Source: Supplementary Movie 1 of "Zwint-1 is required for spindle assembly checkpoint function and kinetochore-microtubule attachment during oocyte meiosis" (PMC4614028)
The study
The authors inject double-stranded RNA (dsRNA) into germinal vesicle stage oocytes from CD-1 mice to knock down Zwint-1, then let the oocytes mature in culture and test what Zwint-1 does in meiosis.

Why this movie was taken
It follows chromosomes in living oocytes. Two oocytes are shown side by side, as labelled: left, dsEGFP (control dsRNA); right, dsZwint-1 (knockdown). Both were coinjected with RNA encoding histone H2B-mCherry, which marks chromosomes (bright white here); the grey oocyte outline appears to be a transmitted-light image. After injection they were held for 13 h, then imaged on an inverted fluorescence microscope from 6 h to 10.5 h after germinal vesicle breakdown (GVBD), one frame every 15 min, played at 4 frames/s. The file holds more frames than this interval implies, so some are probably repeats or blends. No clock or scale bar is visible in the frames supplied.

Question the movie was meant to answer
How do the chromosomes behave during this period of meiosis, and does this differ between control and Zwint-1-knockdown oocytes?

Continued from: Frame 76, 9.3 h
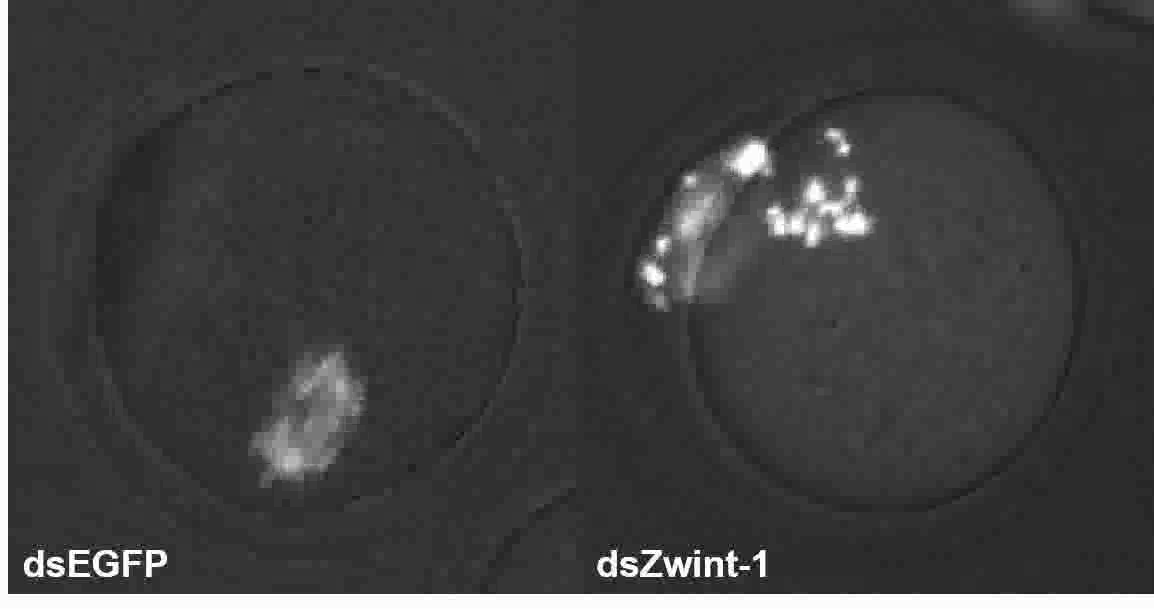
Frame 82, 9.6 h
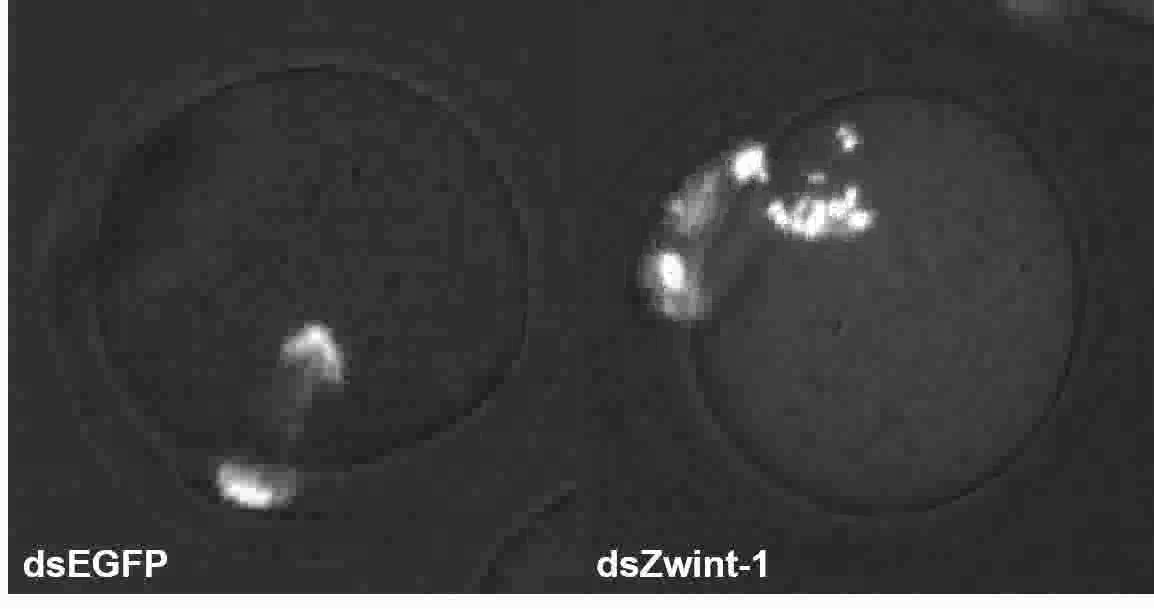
The control oocyte is clearly in anaphase I, which confirms my 9.3 h reading. Within one imaging step, its hollow chromatin mass has resolved into two compact H2B-mCherry sets, one deeper in the egg and one at the surface, where the outline bulges around it and flattens alongside. This is probably early polar body extrusion, in which the spindle midzone and cortical actomyosin would be starting a furrow. The inner set is bent into a cap with its sides trailing toward the division site, as expected when kinetochores lead toward a pole. A faint streak still runs between the sets; trailing arms, a laggard or out-of-focus chromatin could each explain it. Even so, the control parts in far larger, tidier groups than the knockdown did, consistent with attachments corrected before cohesin was cut.

The knockdown egg's scattered bodies have drawn into an uneven row, perhaps congressing on a meiosis II spindle, though a focal shift could merge them. The piece near the cortex remains apart.

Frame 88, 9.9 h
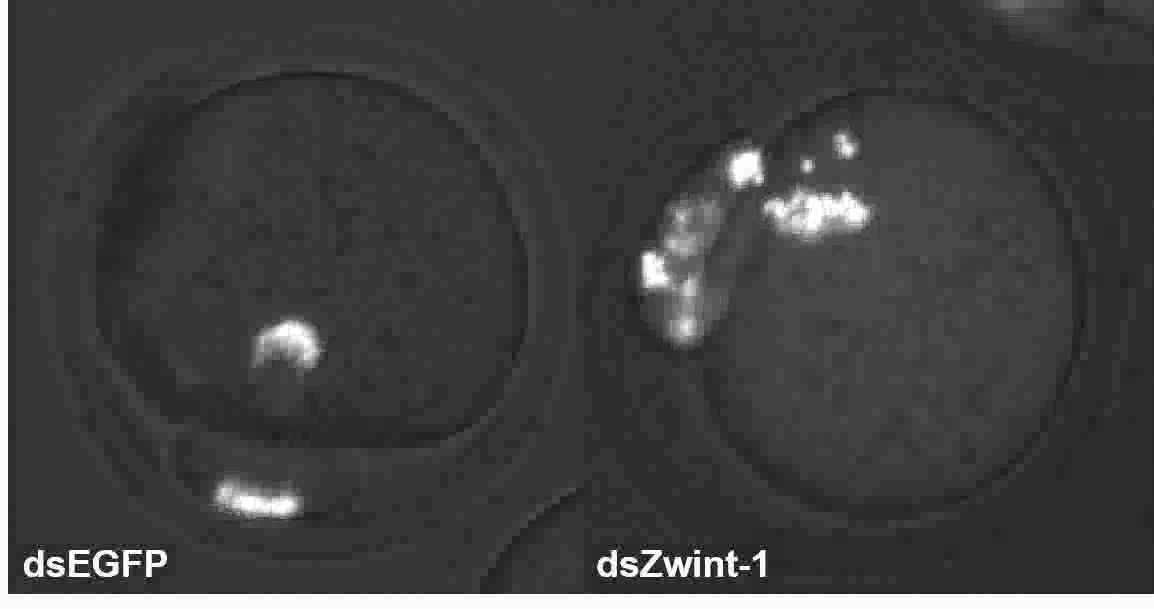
The control oocyte is completing its first division cleanly. In a single imaging step, the bulge seen at 9.6 h has become a polar body with its own outline between the oocyte and the zona, probably shaped by an actomyosin furrow closing around the spindle midzone. One H2B-mCherry-marked set forms a compact bar on the polar body's far side, while the egg's set rounds into a cap opening toward the division site. The streak between them no longer crosses the boundary, and only a faint haze remains beneath the cap. This favours trailing arms or a brief laggard that cleared in time over a lasting bridge, although focus changed too. Abscission cannot be judged.

In the knockdown egg, the row of chromosomes holds together without tightening, its length and width unchanged within a few per cent. This still fits gathering on a meiosis II spindle, but not yet a compact plate, and two small bodies remain apart on its cortical side. Its polar body chromatin lies in several clumps, unlike the control's single bar, so uneven segregation remains likely but uncounted.

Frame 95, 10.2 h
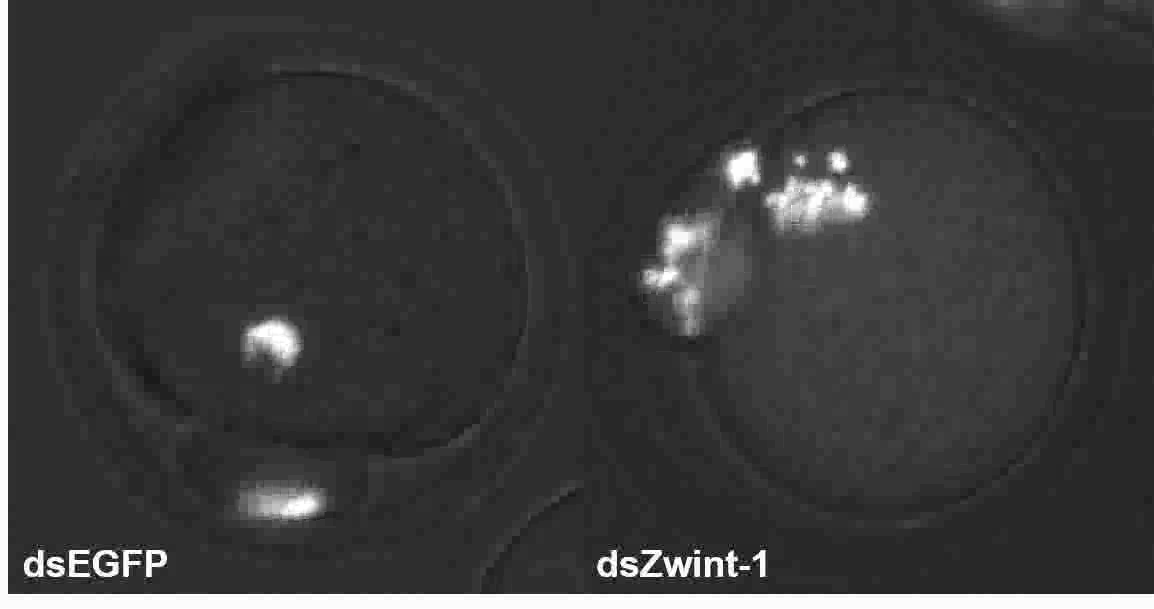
The control oocyte is settling into late anaphase or telophase I, with each chromosome set holding together. The egg's H2B-mCherry-marked set has tightened into a smaller cap, and the haze beneath it is gone apart from a short tail on one side. This fits trailing arms being drawn in toward the pole and strengthens the case against a lasting bridge, although focus has shifted and one end of the polar body's bar is now blurred. The egg and polar body sets carry about equal signal, as expected if homologues were shared evenly. The set has not yet spread as the knockdown's did, so entry into prometaphase II is not visible.

The knockdown egg's chromosomes keep the same overall band, but it now breaks into separate short, bright pieces, so the chromosomes are gathered without being tightly aligned. The larger of the two stray bodies has moved closer to the band, cutting the gap to about a quarter, while the clump at the polar body's neck barely moves. This favours the stray being drawn in on a meiosis II spindle over rotation of the cell, though a focal shift could contribute. The neck clump remains isolated, so this lagging chromatin has joined neither main group.

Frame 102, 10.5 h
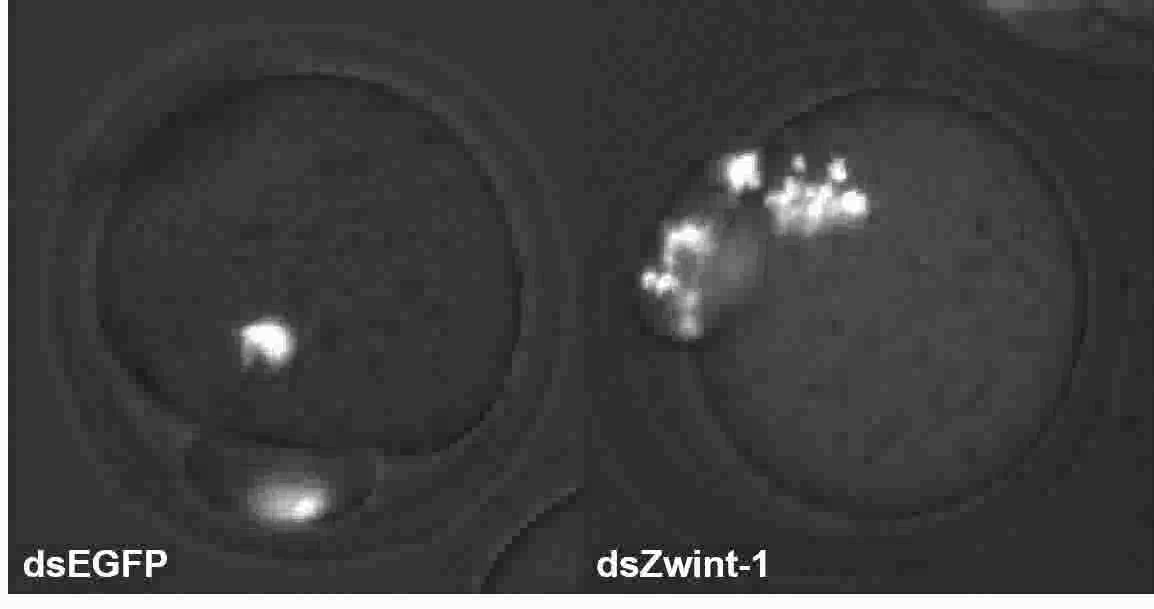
The control oocyte ends the movie with its first division cleanly partitioned, though still without visible meiosis II spreading. The egg's H2B-mCherry-marked set remains a compact cap with only a shallow notch facing the polar body, no chromatin lies between them, and the two sets still carry signal within about a tenth of each other. The polar body's own outline is now clear; its set looks rounder and hazier, from refocusing or from chromosomes gathering as the spindle shortens.

In the knockdown egg, the larger stray body continues toward the loose band and now almost touches it, which fits late congression on a meiosis II spindle. The smaller body and the clump at the polar body's neck remain separate, so not all strays were resolved within the movie. Its polar body chromatin is still irregular and clumped.

About 1 h after anaphase first showed, the knockdown still had a clump and a detached piece at the division site, whereas the control is clear. The knockdown's egg set was also still one mass at that point, so the control's lack of spreading is not itself a difference. Together with its earlier anaphase, the knockdown's errors fit Zwint-1 supporting both checkpoint restraint and attachment correction. One oocyte of each kind cannot establish that, nor confirm aneuploidy.

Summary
In meiosis I, kinetochores attach paired homologues to the spindle and correct wrong attachments, while the checkpoint restrains APC/C. Once it is satisfied, separase cuts arm cohesin and one set of homologues leaves in the polar body.

The control oocyte kept its bivalents in one plate from 6.0 to 9.1 h while the plate drifted toward the cortex. It probably entered anaphase at about 9.3 h, parted two compact sets by 9.6 h, had an outlined polar body by 9.9 h and ended with no chromatin between sets of about equal signal.

The Zwint-1-knockdown oocyte began with a ragged cluster and probably one or two stray bivalents, which lay near the cortex by 6.8 h while the rest stayed in one mass. Anaphase first showed at 7.1 h, and chromatin stretched from cortex to interior until 7.6 h. A polar body had formed by 8.0 h, with a thread and clump at the division site. By 8.5 h the visible strands toward the egg were gone. The egg's chromosomes then scattered and regrouped loosely, probably in prometaphase II. One stray body was drawn almost to the band by 10.5 h, but another and the neck clump stayed apart.

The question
The movie answers partly. It shows clearly that these two oocytes behave differently. The knockdown aligns poorly (6.0–6.8 h), enters anaphase about 2 h earlier (7.1 against 9.3 h), stretches chromatin across the division (7.4 h) and leaves pieces scattered (8.5–10.5 h). The control holds its plate at 7.4 and 8.5 h, then separates two tidy sets (9.6 h) that stay clear of the division site (10.5 h). This fits Zwint-1 supporting checkpoint restraint and attachment correction: disabling the checkpoint in mouse oocytes brings anaphase forward by 2–4 h [PMC3220673]. However, control oocytes of one strain extrude polar bodies anywhere from 7.5 to 9.5 h after GVBD [PMC2082075], so a 2 h gap in one pair could be chance. With no labelled spindle or kinetochores, and single, shifting focal planes, the movie cannot show frequency, mechanism or aneuploidy. Early anaphase alone might also cause some lagging, but the stray chromosomes seen before anaphase show that alignment was incomplete when it began.

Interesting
First, the knockdown formed a polar body despite chromatin at its neck (8.0–10.5 h). Cytokinesis may not wait for trapped chromatin. I am confident of the clump, but not that abscission finished. Labelled membrane and midbody, with photobleaching or dye transfer across the neck, would test this.

Second, chromatin in the knockdown's polar body also became scattered clumps (9.6–10.5 h). The polar body may share a meiosis II-like state, or sisters may have separated early. Confidence is low, because focus changed. Chromosome spreads with centromere labels, plus Rec8 and Sgo2 staining, would distinguish these.

Third, the control's plate moved outward from about 0.4 to 0.57 of the cell radius between 6.0 and 9.1 h. Slow spindle migration could continue during metaphase, so early anaphase might shorten it and alter polar body size, although migration after anaphase onset can compensate in mouse oocytes [PMC6168559]. Confidence is moderate, because the cell shifts and may rotate. Three-dimensional tracking of spindle and cortex, with timed checkpoint inhibition, would test this.

